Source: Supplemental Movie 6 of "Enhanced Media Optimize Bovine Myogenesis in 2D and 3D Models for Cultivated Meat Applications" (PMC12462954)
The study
The authors grow primary myoblasts from cow muscles and compare a conventional low-serum differentiation medium with media containing small molecules, in flat cultures and in 3D tissue-engineered muscle rings.

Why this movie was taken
It belongs to a set of three muscle-ring movies, one per differentiation medium. Myoblasts from masseter muscle (MM) were cast in a fibrinogen, thrombin and Matrigel gel in ring moulds, moved to 3D-printed silicone scaffolds, then switched to differentiation medium for up to 5 days. This ring was in iFRC: serum-containing iMPC medium with bFGF, Forskolin, RepSox and CHIR99021. It is a single greyscale view with no label or colour marker, taken on an inverted microscope. Ring videos were recorded at 10-25 frames per second; the exact rate, day and scale of this one are not given. Many frames in the file are repeats. Nothing in the frames labels which parts are tissue and which are scaffold.

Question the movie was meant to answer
Does the muscle ring show any movement during the recording, and if so, where and with what timing?

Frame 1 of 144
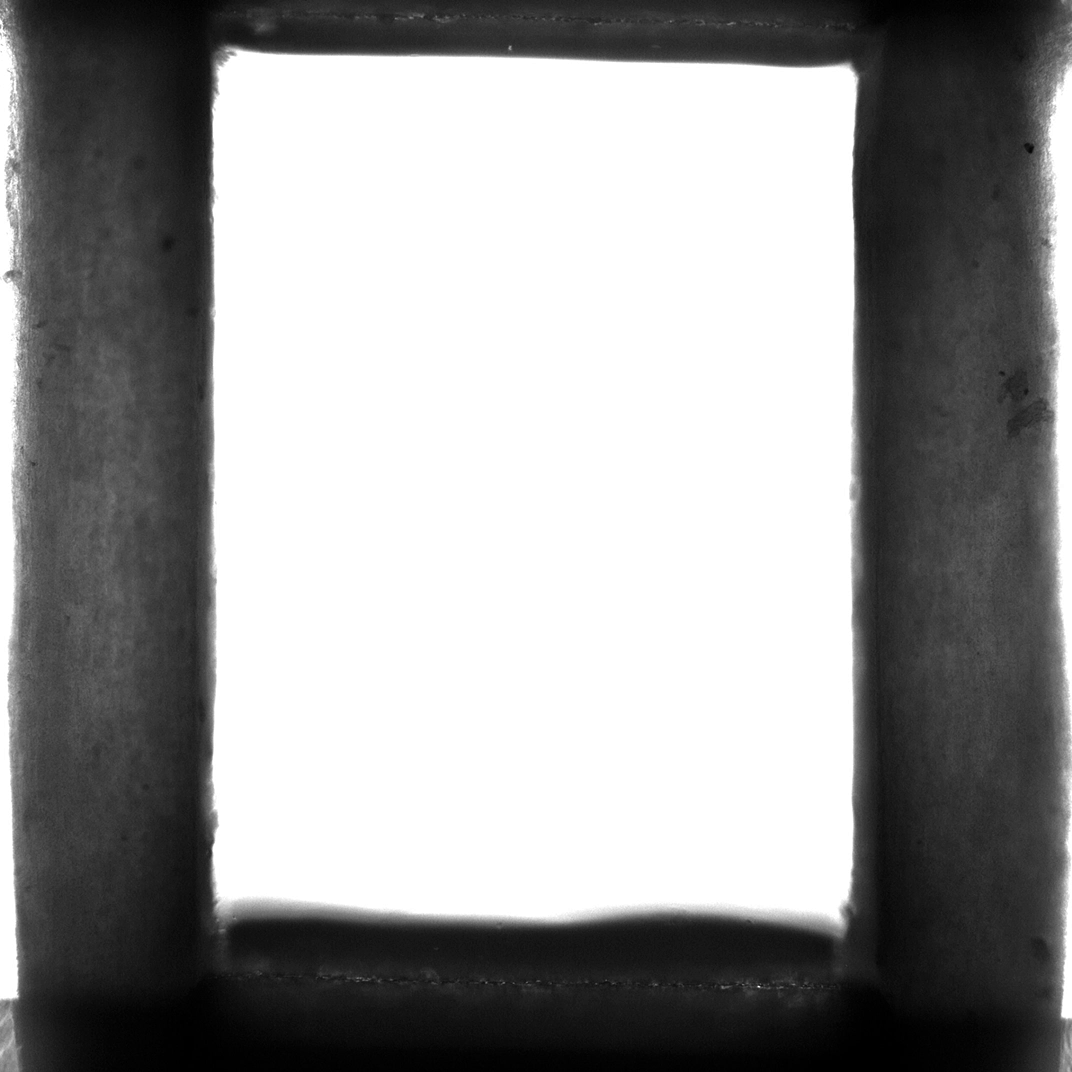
The system is a small engineered muscle in which cow masseter myoblasts have been cast in a fibrin-Matrigel gel and stretched around a silicone holder. In such rings the cells generally pull the gel compact, align along the line of tension and fuse into multinucleated myotubes. Mature myotubes can then twitch, as calcium released from the sarcoplasmic reticulum lets myosin pull on actin in the sarcomeres, and a held ring passes that force to its anchors. In iFRC, Forskolin raises cAMP, RepSox blocks TGF-β receptor signalling and CHIR99021 inhibits GSK3, activating Wnt signalling; bFGF usually favours proliferation. The recording asks whether this mix yields tissue that moves, and with what rhythm.

At this moment the ring appears compacted and under tension: the two long side bands, probably its arms, are straight, dense and smooth-edged, with faint lengthwise streaks that suggest aligned cells or matrix. The dark crossbars joining them are probably scaffold, perhaps with tissue wrapped around, though nothing labels the boundary. Transmitted light cannot resolve myotubes or sarcomeres in tissue this thick. One frame also cannot separate active contraction from the passive tension of a remodelled gel, so this is the reference position for judging any twitch.

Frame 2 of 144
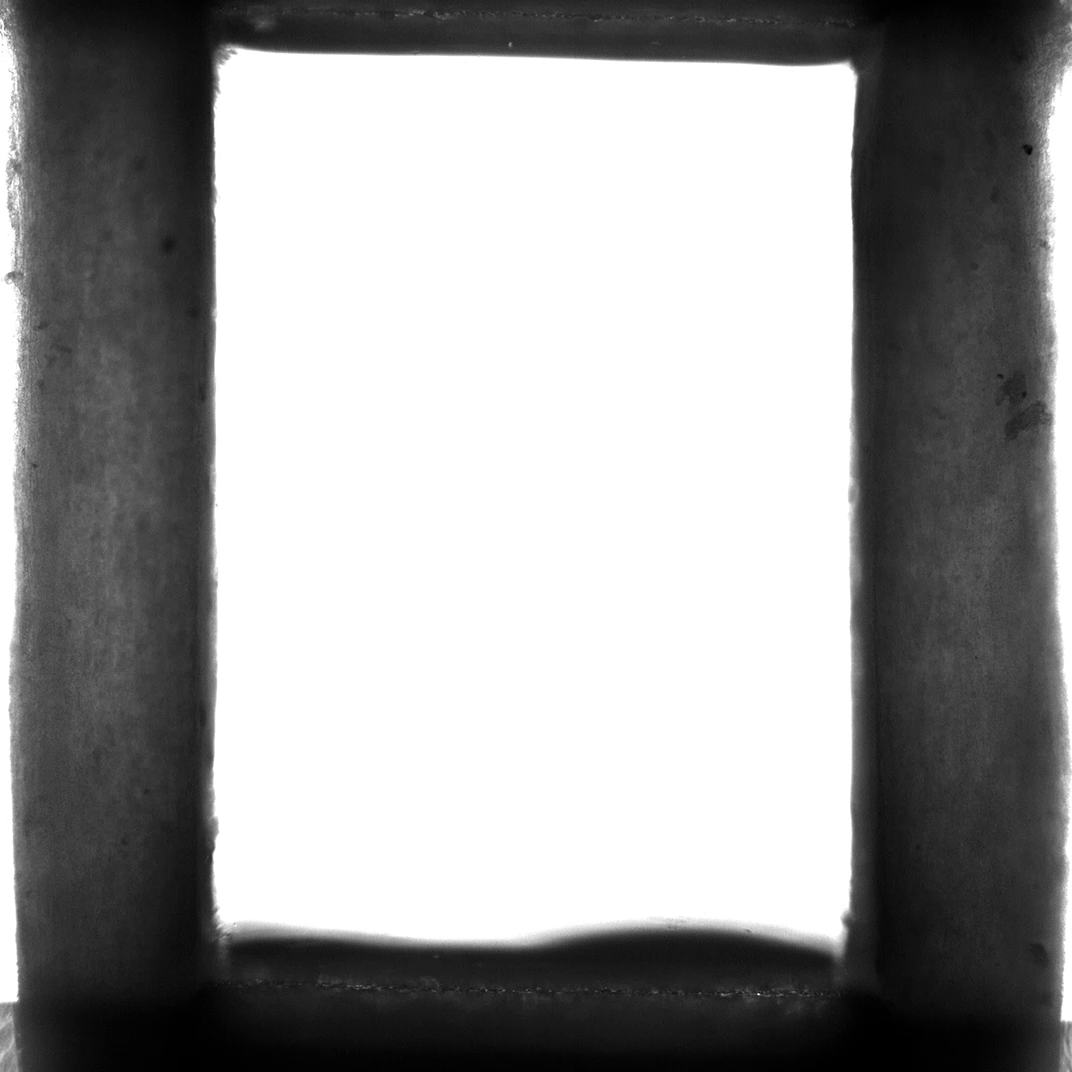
The ring lengthens over this single step, most simply because its muscle is relaxing and the holder springs back. At the lower end, the inner edge of the crossbar moves away from the opening and its dark rim narrows, while the scaffold line behind it shifts outward about two-fifths as far. Marks low on both arms follow by about a quarter of the edge's travel, those near mid-length by roughly half as much again less, and the uppermost ones barely, while the upper crossbar's inner edge edges the opposite way. This gradient means the arms change length along much of their extent, and it argues against stage drift.

If the myotubes were active in frame 1, calcium reuptake and myosin detachment would now let a flexible post straighten, which could also explain the narrower rim. Tilting of the holder or of tissue wrapped around it remains possible, and one step cannot show a rhythm. Such a fast change is unlikely to be gel remodelling. Frame 1 may therefore have caught the ring shortened, so it should not be taken as the resting position.

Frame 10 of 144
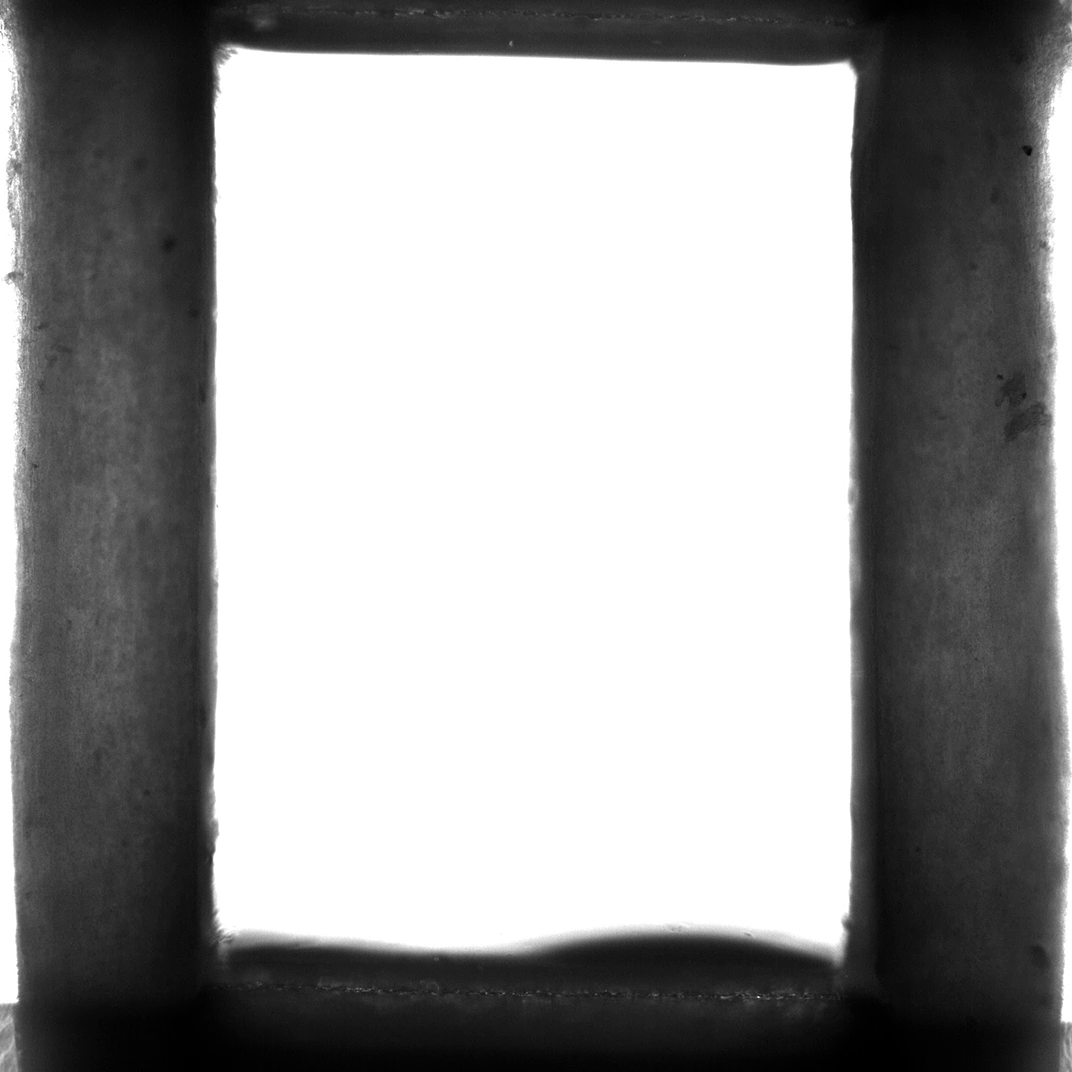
The ring finishes lengthening and settles near a longer resting length, as expected if its muscle is completing relaxation. The lower crossbar's inner edge keeps receding from the opening, mostly by about frame 5, then barely shifts through frame 10. The dark rim thins further while the grainy line behind it moves only about two-fifths as far, and the upper crossbar and upper arms scarcely move.

This fast-then-slow return fits falling force: the sarcoplasmic reticulum would pump calcium back, cross-bridges would detach, and the stretched matrix and bent holder would recoil against viscous drag. A passive holder settling after a knock could give the same curve, so relaxation is probable but not proven. Because the rim moves more than the scaffold line, part of the visible displacement is probably tilt or local deformation at that anchor.

No new shortening follows yet, so there is no rhythm to report. Frame 10 is a better provisional resting position than frame 1.

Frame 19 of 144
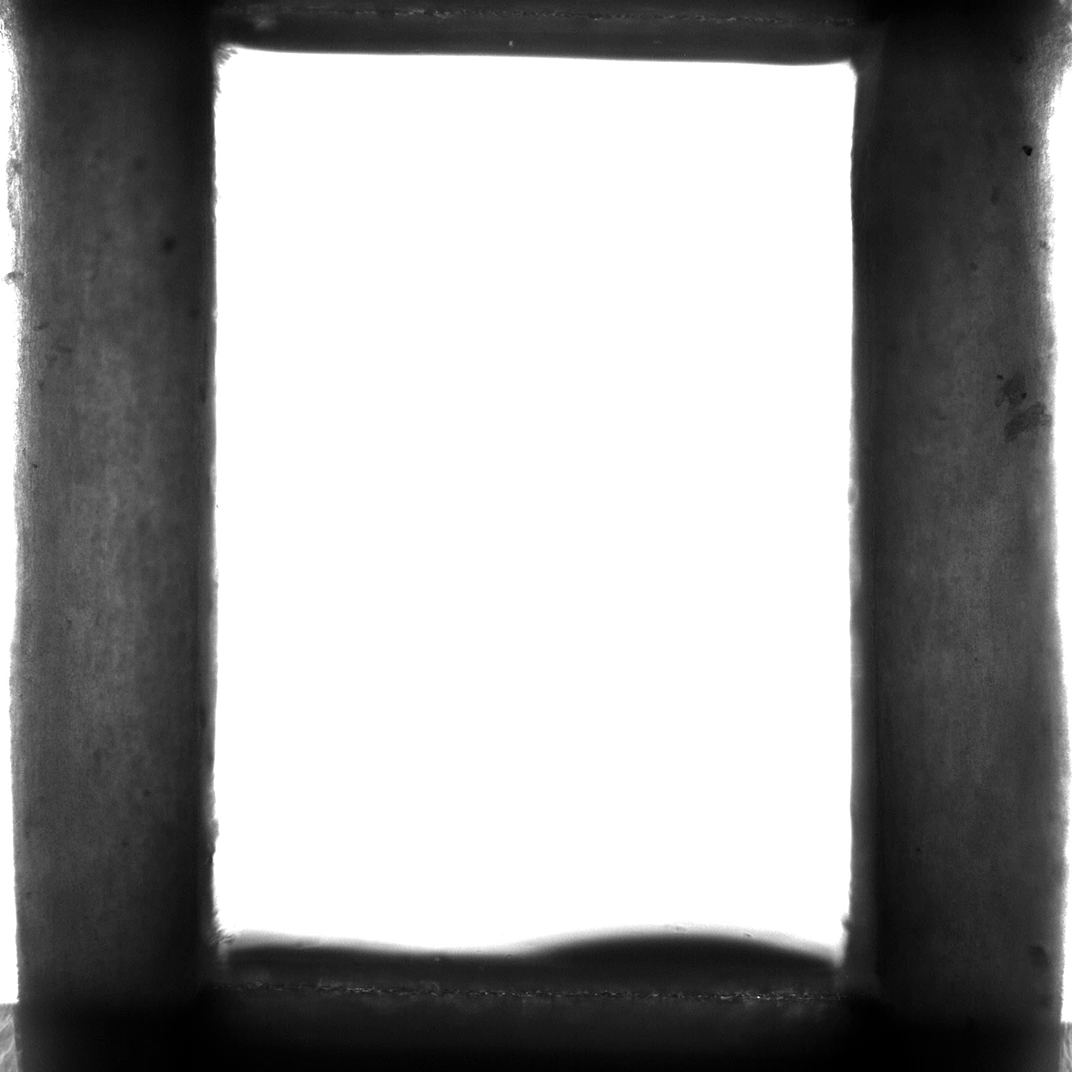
The ring is at rest, holding the longer length it reached by frame 10. The lower crossbar's inner edge, its dark rim and the marks low on the arms keep their positions through frame 19, with no shortening and only a last trace of lengthening, under 2% of the opening recoil. This plateau supports frame 10 as the resting position and suggests that the earlier recoil is essentially complete.

If that movement was a relaxation, the myotubes are now probably between contractions, with low cytosolic calcium, tropomyosin covering most myosin-binding sites on actin, and passive matrix tension balancing the holder. The arms remain straight, so rest does not mean slack. A holder that had simply settled after a knock would look just as still, so the pause does not settle the cause. A repeated shortening would favour active muscle. No frame so far is a duplicate, so the stillness is a real pause of many frames, although the unknown frame rate prevents an exact duration.

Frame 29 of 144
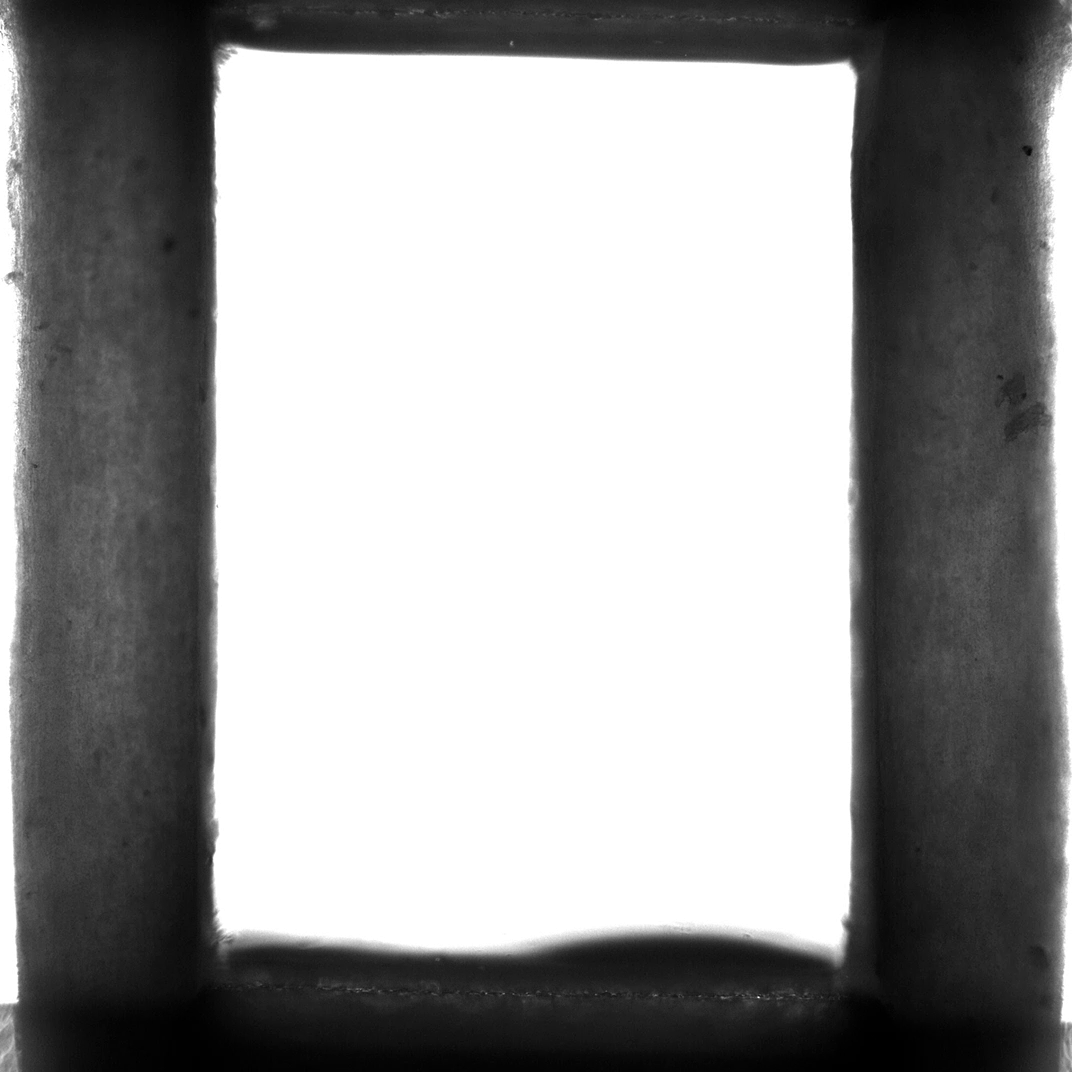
The ring stays at rest through frame 29. Both crossbars' inner edges, the lower dark rim and the marks along the arms hold their positions, so the tissue neither shortens again nor creeps longer. The absence of slow creep suggests that the matrix and holder have reached mechanical balance.

The arms also show no local jerks or passing ripples. Any spontaneously active myotubes are therefore silent, or too weak or too few to deform this thick tissue visibly; sub-threshold calcium events or twitches deep inside would be missed here. If the opening recoil was the end of a contraction, the quiet phase now lasts longer in frames than the visible relaxation did, which would fit separate twitches better than sustained tetanus or continuous fluttering. With no second shortening yet, a one-off passive settling of the holder explains the record equally well.

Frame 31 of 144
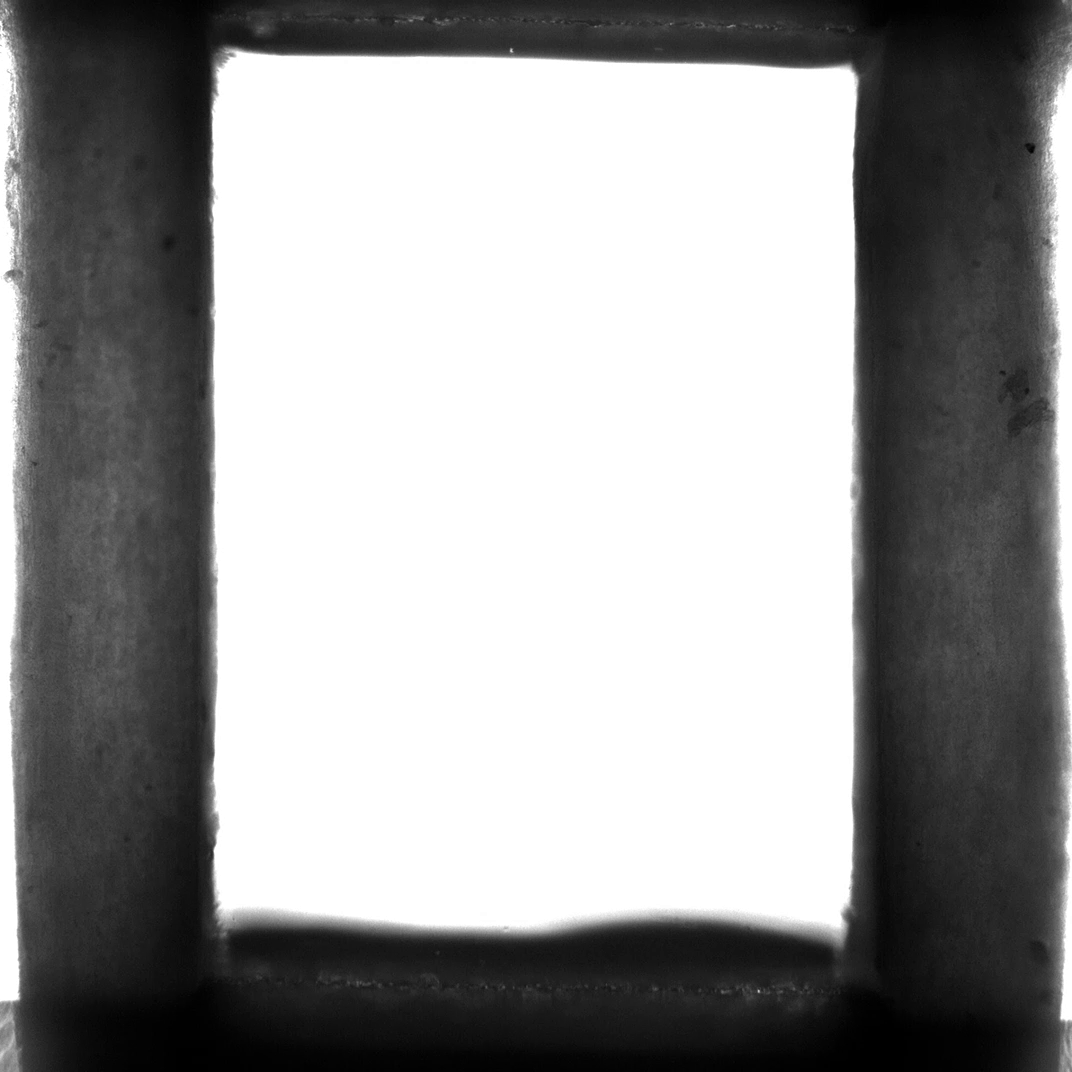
The ring shortens again, most simply because its myotubes are contracting together. It is unchanged at frame 30. By frame 31 the lower crossbar's inner edge has jumped into the opening and its dark rim has thickened, reversing the opening recoil. The upper crossbar edges slightly toward it. Marks along both arms shift toward the upper anchor, those near mid-length about two-thirds or more as far as those low down, so shortening is spread along the arms rather than confined to one end. Opposed movement of the two ends indicates a pull along the arms rather than stage drift.

This onset after a long quiet phase weakens the one-off settling explanation in the earlier notes, although a second knock is not excluded. In a twitch, an action potential would release sarcoplasmic calcium, troponin would shift tropomyosin, and myosin would pull before the load can recoil. The abrupt rise, faster than the earlier drawn-out return, fits that sequence. The grainy scaffold line moves about a third as far as the rim, so most of the visible response at the edge is still tilt or local deformation at the lower anchor. The frames do not show what triggered it.

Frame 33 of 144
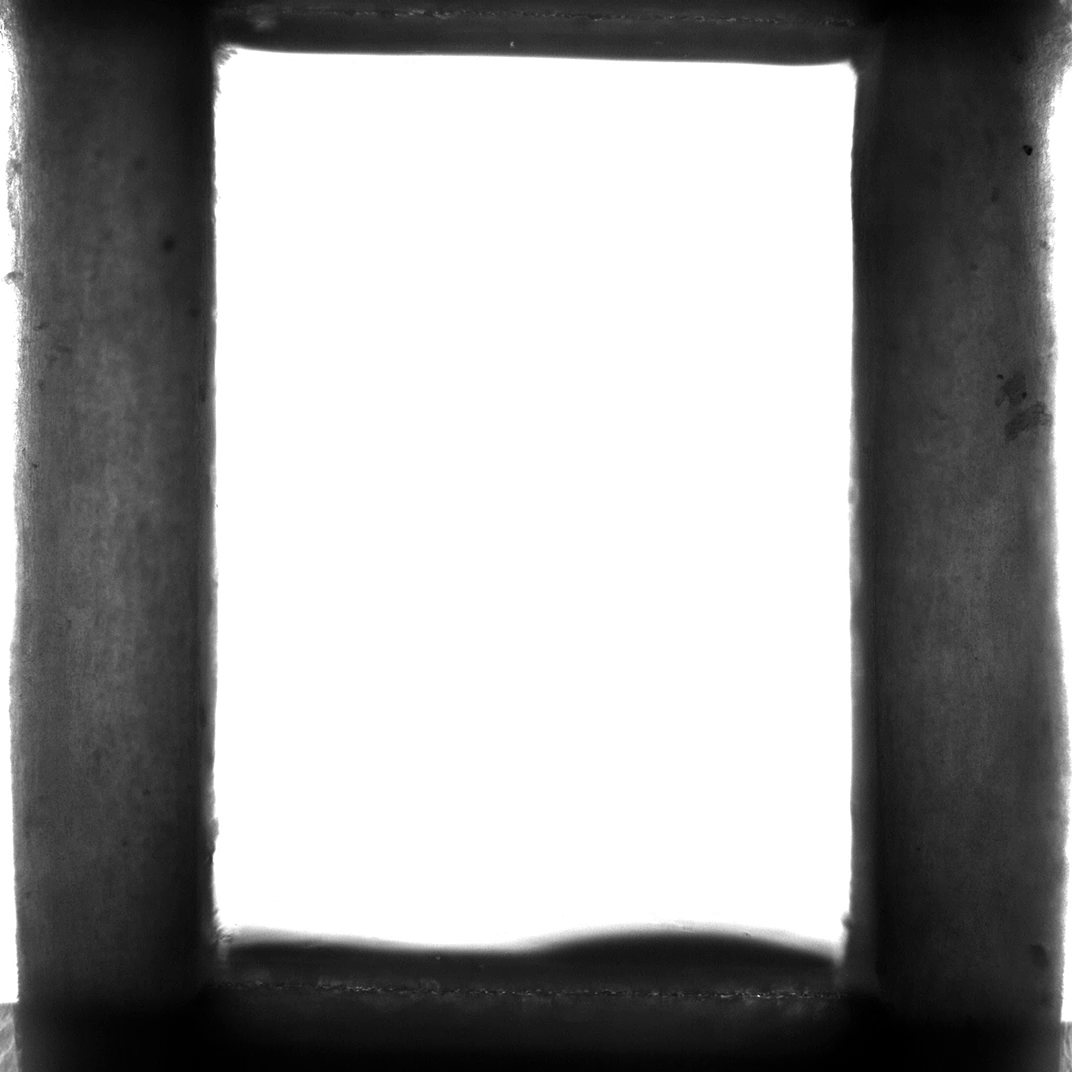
The ring is already relaxing, so its second shortening looks like a brief twitch rather than a sustained contraction. The lower crossbar's inner edge stands almost equally far in at frames 31 and 32, but this is not a plateau: by frame 32 marks low on the arms have given back about a tenth to two-fifths of their shift, marks near mid-length most of a half or more, and the upper crossbar has begun to retreat. The peak therefore probably fell between these two frames, one catching the rise and the other the fall. By frame 33 the edge has receded clearly, its dark rim has thinned and both ends have separated as in the opening recoil.

A rise and most of a fall within about two frames fits a prompt end to activation, with the sarcoplasmic reticulum reclaiming calcium, cross-bridges detaching and the stretched matrix and bent holder recoiling. This sequence is inferred, since calcium is not imaged. A shortening and return matching the first event's direction strengthens the case for active myotubes over settling. Whether the ring regains its full resting length remains to be seen, and the sparse sampling limits any estimate of peak size.

